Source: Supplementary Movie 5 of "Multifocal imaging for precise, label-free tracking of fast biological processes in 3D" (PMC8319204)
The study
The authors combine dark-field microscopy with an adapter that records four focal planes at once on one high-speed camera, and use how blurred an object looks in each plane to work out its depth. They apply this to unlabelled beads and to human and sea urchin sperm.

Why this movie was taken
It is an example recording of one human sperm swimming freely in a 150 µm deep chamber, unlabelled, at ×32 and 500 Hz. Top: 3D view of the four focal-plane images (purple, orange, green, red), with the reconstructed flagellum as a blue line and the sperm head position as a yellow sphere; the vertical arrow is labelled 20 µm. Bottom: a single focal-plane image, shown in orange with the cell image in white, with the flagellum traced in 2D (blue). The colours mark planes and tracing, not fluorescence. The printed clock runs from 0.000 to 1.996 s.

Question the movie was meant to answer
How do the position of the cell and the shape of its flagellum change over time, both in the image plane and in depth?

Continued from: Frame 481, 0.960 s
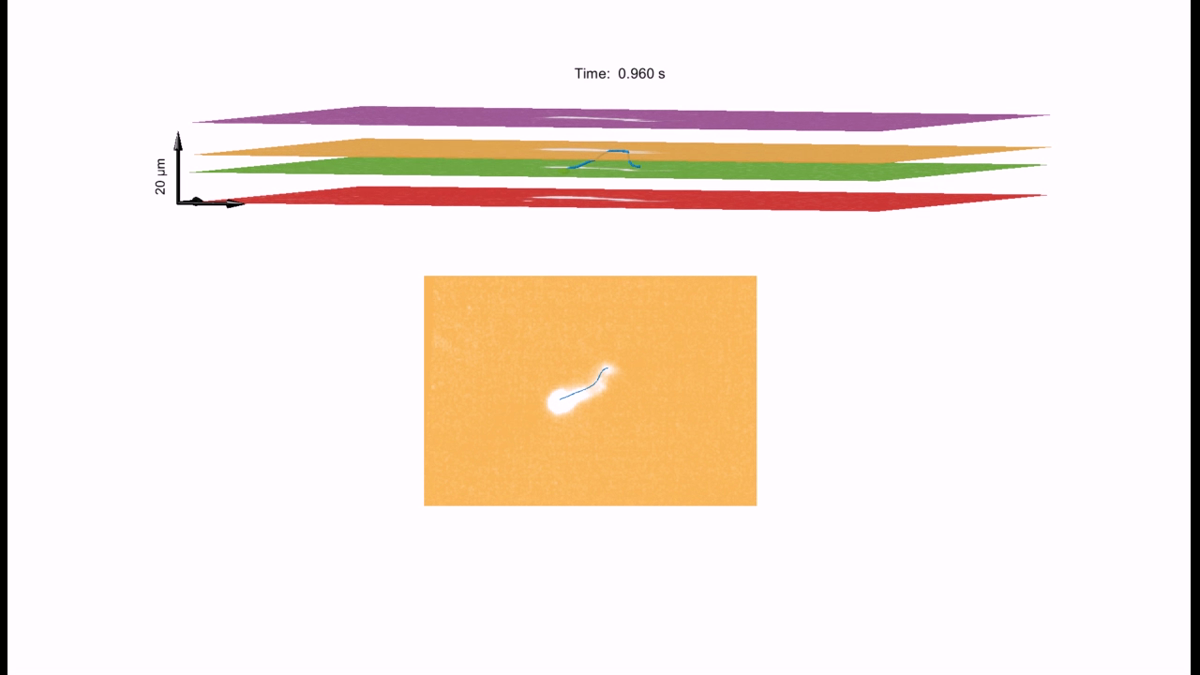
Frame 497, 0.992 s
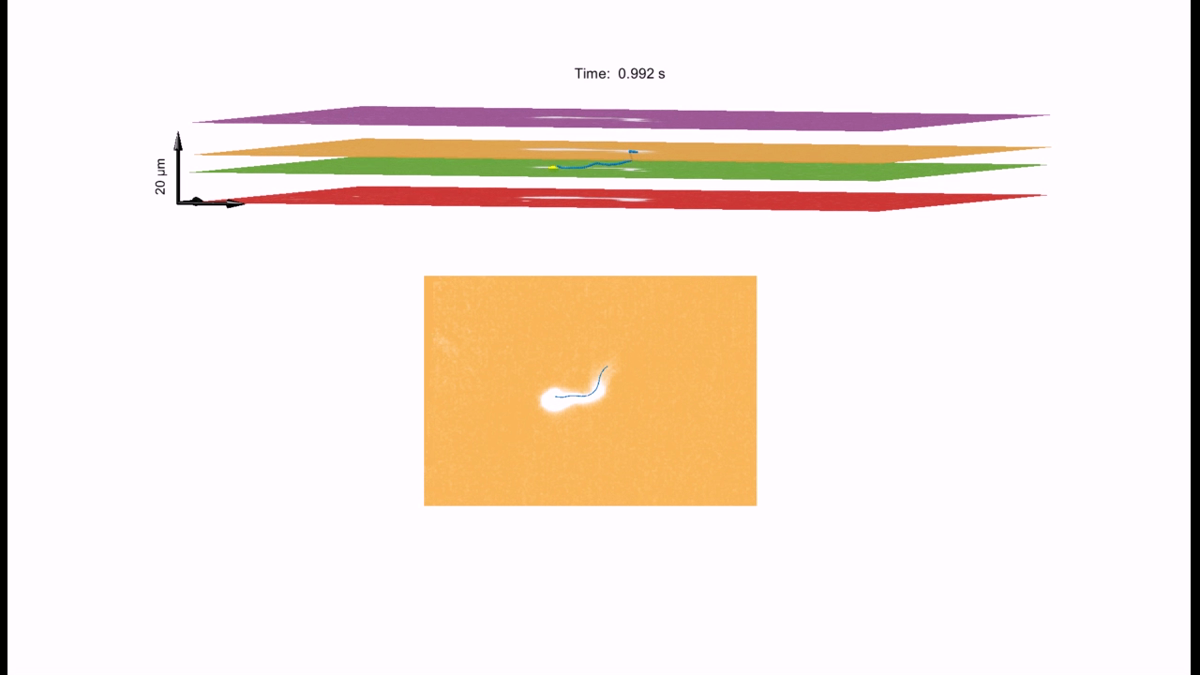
The sperm sends one in-plane bend off its flagellum and replaces it with another of the same sense, so new zones of dynein-driven sliding are entering behind those that leave. The old bend fades at the tip by 0.968 s. A new one curves the stretch behind the head at 0.976 s, with a weaker opposing bend ahead of it at 0.984 s, then sharpens beyond mid-flagellum. These same-sense bends are only about 32 ms apart, yet the whole pattern has been repeating only every 0.104 s. They are also unequal, the first weak and the second strong, so they look like parts of a longer cycle rather than equal beats.

The depth arch is also leaving: its rising edge moves tipward while the proximal flagellum levels out and the distal end lifts. Similar in-plane bends at 0.960 and 0.992 s thus have different depth profiles. A beat plane turning over between bends, as in rolling, would make successive bends look strong or weak in the image plane, but a twisted waveform remains possible. The head swings slightly and advances about a tenth of the traced length, without clear climbing.

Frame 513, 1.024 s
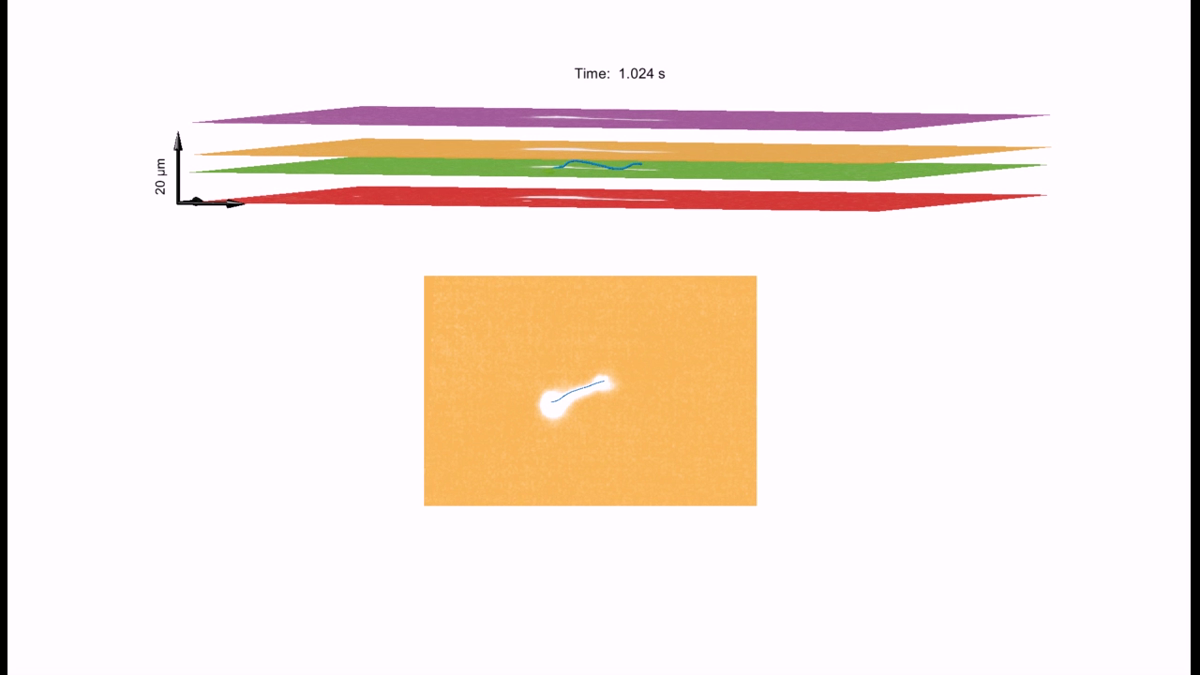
The sperm runs its sharp in-plane bend off the tip and follows it with an opposing bend, as expected if dynein activity switches sides of the axoneme. By 1.008 s only a small terminal hook remains while the opposing arch occupies mid-flagellum. By 1.016 s that arch has almost gone, leaving the flagellum nearly straight in the plane.

Bending continues in depth: a trough moves from around mid-flagellum at 1.008 s toward the distal quarter by 1.024 s, while a raised arch grows behind the head. This repeats the 0.472–0.504 s sequence about 0.52 s later, or five 0.104 s intervals, so the three-dimensional cycle is well preserved.

No hook like that of 0.992 s has formed 32 ms later; instead the bending has passed into depth. Successive bends therefore differ in direction as well as strength. A beat plane rotating between beats could explain this, but so could a slower twisted waveform. The head swings sideways and bobs with little advance, probably rocked by reaction forces.

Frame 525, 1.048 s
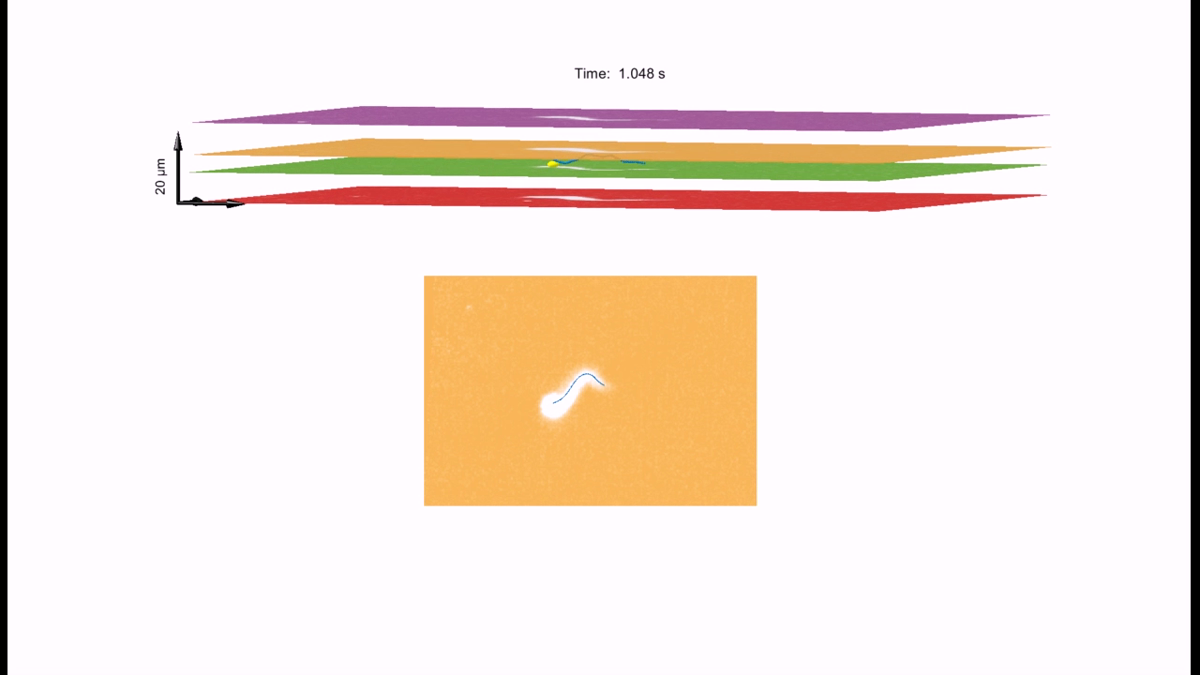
The sperm converts its nearly straight in-plane shape into one strong bend, probably because dynein-driven sliding has built up on one side of the proximal axoneme and then spread tailward. By 1.032 s an elbow lies about a third of the way along the flagellum. Over the next 16 ms its crest moves roughly another 30% of the traced length and tightens, swinging the distal flagellum steeply sideways. The bend therefore grows as it travels.

In depth, the arch behind the head broadens and shifts toward mid-flagellum, while the trough ahead of it becomes shallow and nearly leaves the tip. Depth and in-plane bends thus travel over the same region, although an image plane hides the arch's crest. By 1.048 s the proximal flagellum dips slightly behind a head that has risen a little, perhaps the start of the next depth trough. The head's small rise, with no clear advance, looks like rocking from reaction forces; rolling remains unresolved.

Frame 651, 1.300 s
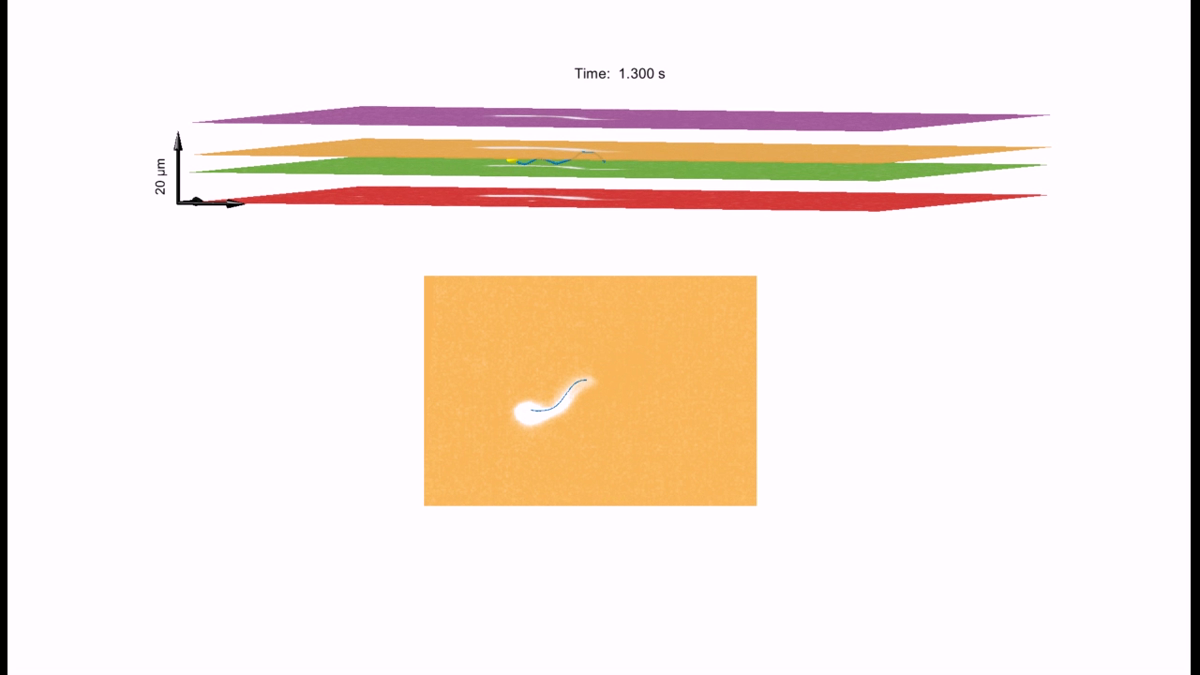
The sperm keeps swimming head first, gaining nearly two-fifths of its traced flagellum's length while its beat recurs in three dimensions. The S-shape of 1.088 s returns at 1.300 s with a low, undulating proximal flagellum and a raised distal arch, though the tip now drops further. The tall arch and steep distal descent at 1.176 s likewise recall 0.760 s, four 0.104 s intervals earlier. Dynein activity is therefore probably following a well-preserved sequence around the axoneme.

The match is imperfect: the in-plane bend at 1.256 s resembles that at 1.048 s, but its crest lies closer to the head and the depth profile is almost flat. The cycle may be slightly longer than 0.104 s, or bending may vary between cycles. Slow rolling unrelated to the beat now looks less likely, because it should progressively reorient the waveform; rolling locked to the cycle remains possible. The head, still near the same depth, shows lateral progress without sustained climbing.

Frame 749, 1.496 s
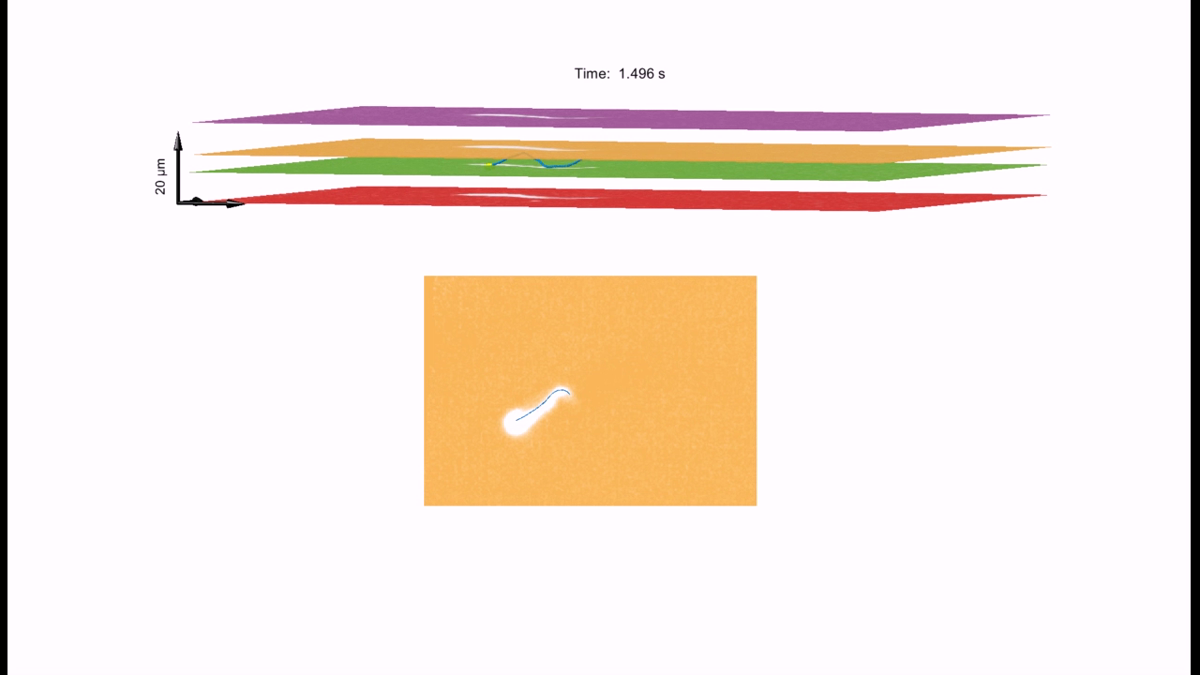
The sperm keeps swimming head first through about two cycles of its three-dimensional beat, advancing a little over a quarter of its traced flagellum's length. Bending again changes direction within each cycle. At 1.368 s a strong in-plane bend spans mid-flagellum while the depth profile is nearly flat. By 1.400 s the in-plane shape is straighter, but the distal flagellum arches several micrometres and drops steeply at the tip.

The terminal hook and distal climb of 1.332 s return at 1.432 s, although the hook begins nearer the head. Likewise, the bend at 1.464 s sits closer to the head than at 1.368 s, and the depth arch at 1.496 s closer than at 1.400 s. These shapes come 96–100 ms after their counterparts and look early in phase, which fits tailward waves with a cycle somewhat longer than 0.104 s, near 0.11 s here.

Dynein activity circulating around the axoneme, or rolling locked to the beat, could produce this. The head stays near the same depth.

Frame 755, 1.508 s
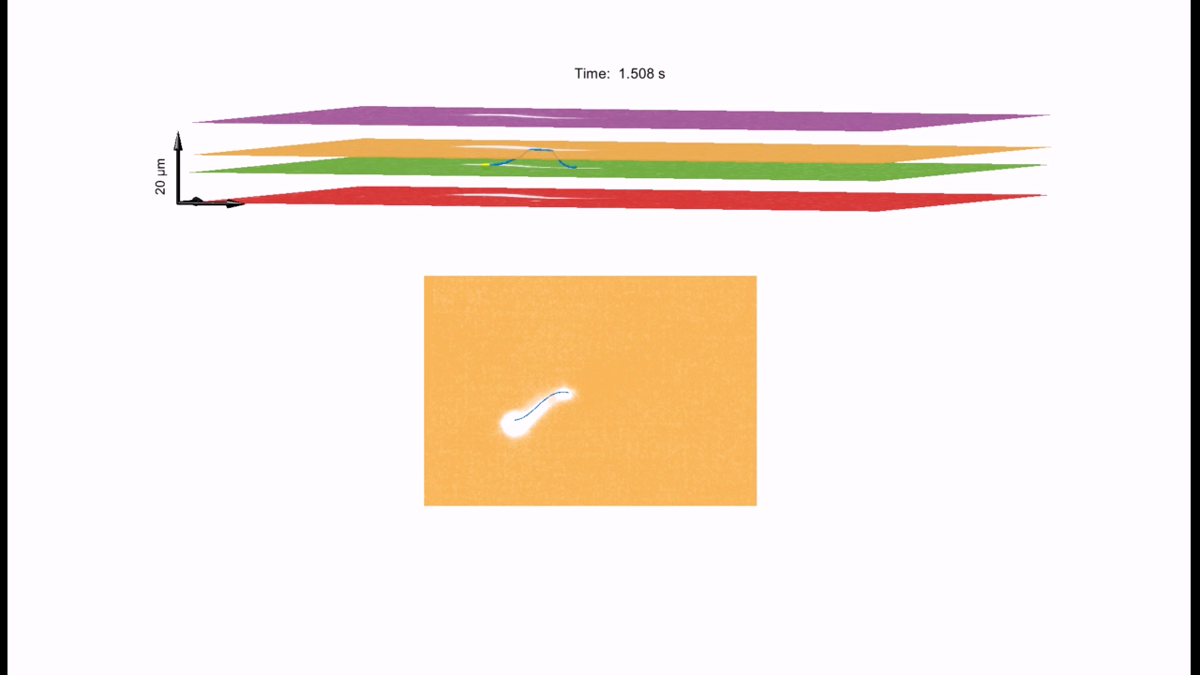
The sperm is sending a depth bend tailward while the hook at the end of its flagellum opens out, as expected if zones of dynein-driven sliding keep moving along the axoneme and turn partly out of the image plane. In 12 ms the depth arch's crest moves from just over a third to about 60% of the way along the traced flagellum and rises by roughly 1 µm. The trough ahead of it runs toward the tip, so the distal end, raised at 1.496 s, now descends.

Most of the hook's unbending occurs in the first 4 ms. By 1.508 s a fresh curve behind the head opposes a gentle distal bend, recreating an S-shape about two 0.104 s intervals after that at 1.300 s. The arch's travel supports reading 1.496 s as an earlier phase of the 1.400 s shape. The head barely advances and stays near the same depth; rolling remains unresolved.

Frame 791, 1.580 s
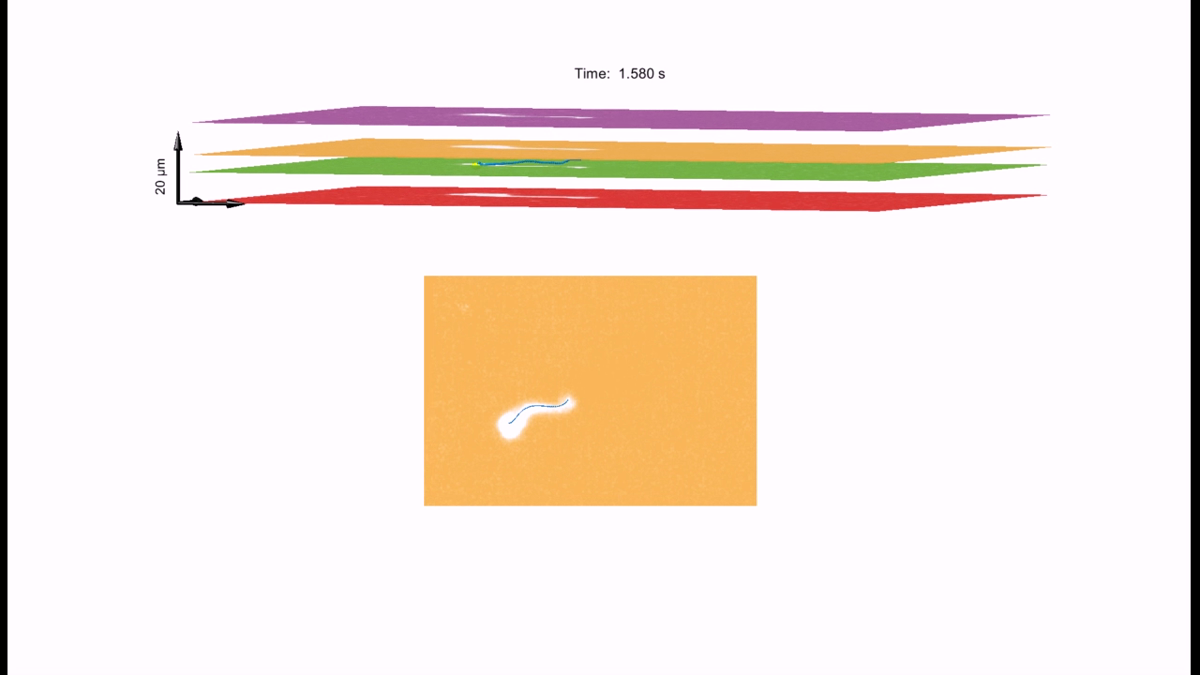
The sperm drives one strong in-plane bend along its flagellum and then builds an opposing one, as expected when dynein activity switches sides of the axoneme. The fresh curve of 1.508 s reaches mid-flagellum by 1.532 s, sharpens into a steep distal hook at 1.544 s and largely runs off the tip by 1.568 s. By 1.580 s a strong opposing bend curves the proximal half.

Depth bending follows the same route later. A trough appears behind the head by 1.532 s, is near mid-flagellum at 1.556 s, moves distally and has almost flattened at 1.580 s. It passes mid-flagellum about 24 ms after the in-plane bend, near a quarter of the repeat, which fits bending whose direction rotates around the long axis. At 1.544 s the hooked end also climbs to roughly 5 µm and turns down again at the tip.

Opposite strong bends are roughly 50 ms apart, half a repeat, with weaker curves between them. One slow beat per repeat would give the strong pair. A faster beat on a cell that rolls once per repeat would also give the weaker curves. The head bobs and advances slightly without sustained climbing.

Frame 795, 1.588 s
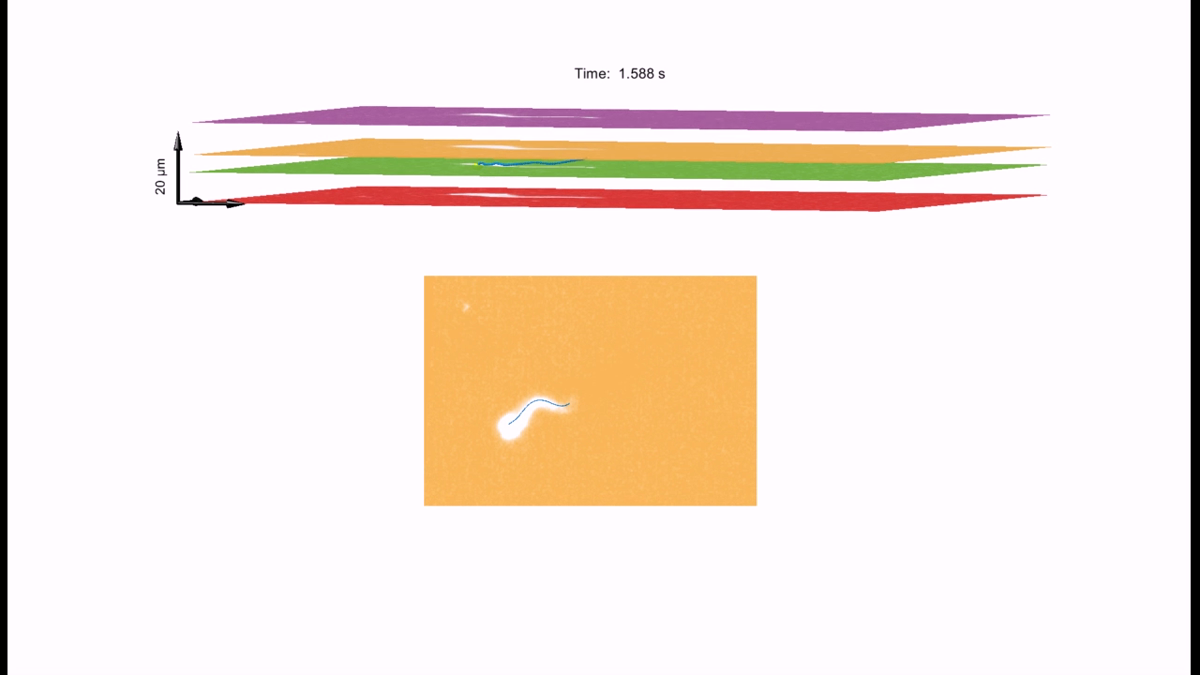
The sperm strengthens its newest in-plane bend while carrying it tailward, probably because dynein-driven sliding is still building on one side of the axoneme as the active zone moves distally. Over 8 ms the crest moves from just over a third to roughly half of the way along the traced flagellum and becomes more curved. The stretch behind it straightens, and the preceding bend shrinks to a slight upturn at the tip, as expected if it is running off the end.

The depth profile stays comparatively shallow, as it did during the strong in-plane bend at 1.368 s. The abrupt rise near the tip becomes a longer, gentler climb beyond a small mid-distal dip. Part of this reflects the opening end hook viewed obliquely, so these small changes do not by themselves show a depth wave advancing. The head hardly moves, and rolling remains unresolved.

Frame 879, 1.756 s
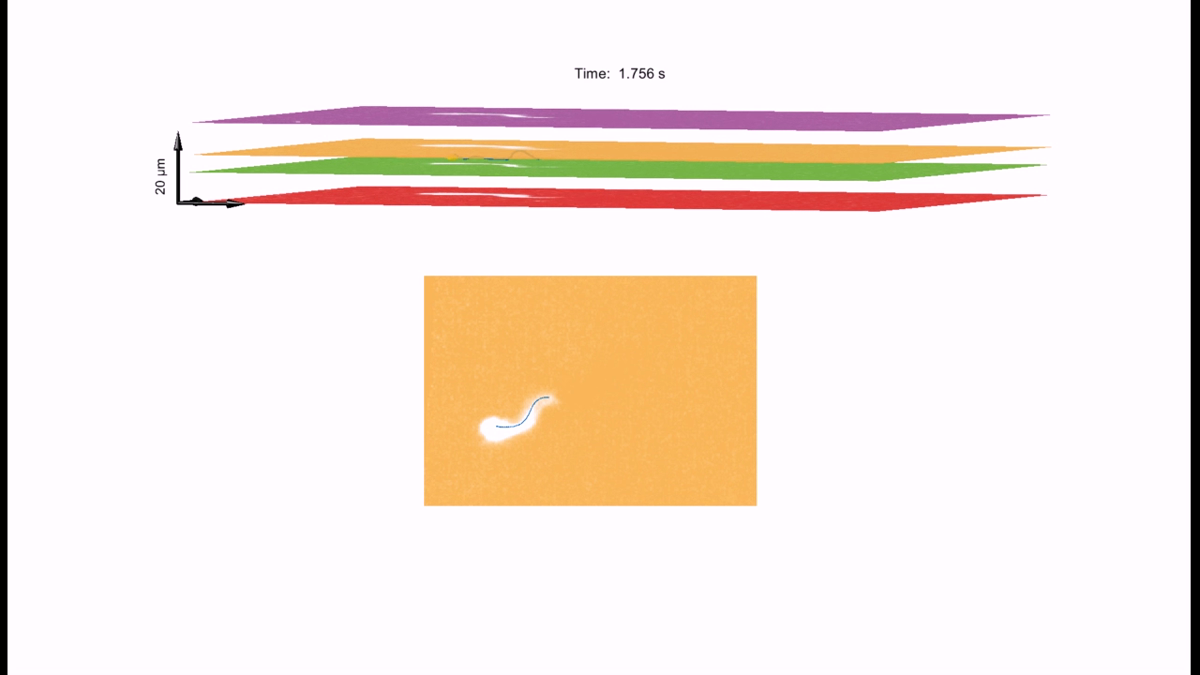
The sperm runs through about one and a half cycles of its three-dimensional beat, with successive half-cycles reversing direction. The strong bend of 1.588 s is opposed at 1.644 s. The sharp terminal hook at 1.672 s, with a proximal depth trough and distal rise, gives way by 1.728 s to an opposite hook, now with a proximal arch followed by a trough. In-plane and depth bending therefore reverse together within 56 ms. Dynein activity switching to the opposite doublets would do this, but so would half a roll, which turns a similar bend over in both directions at once. The reversal alone does not show how many beats each cycle holds.

At 1.700, 1.728 and 1.756 s the waveform looks slightly earlier in its cycle than 112 ms before: bends lie nearer the head or have yet to leave the tip. The cycle has therefore lengthened here, to about 0.12 s.

The head advances roughly a fifth of the traced flagellum's length at nearly constant depth. A twisted beat or beat-locked rolling could still produce this waveform.

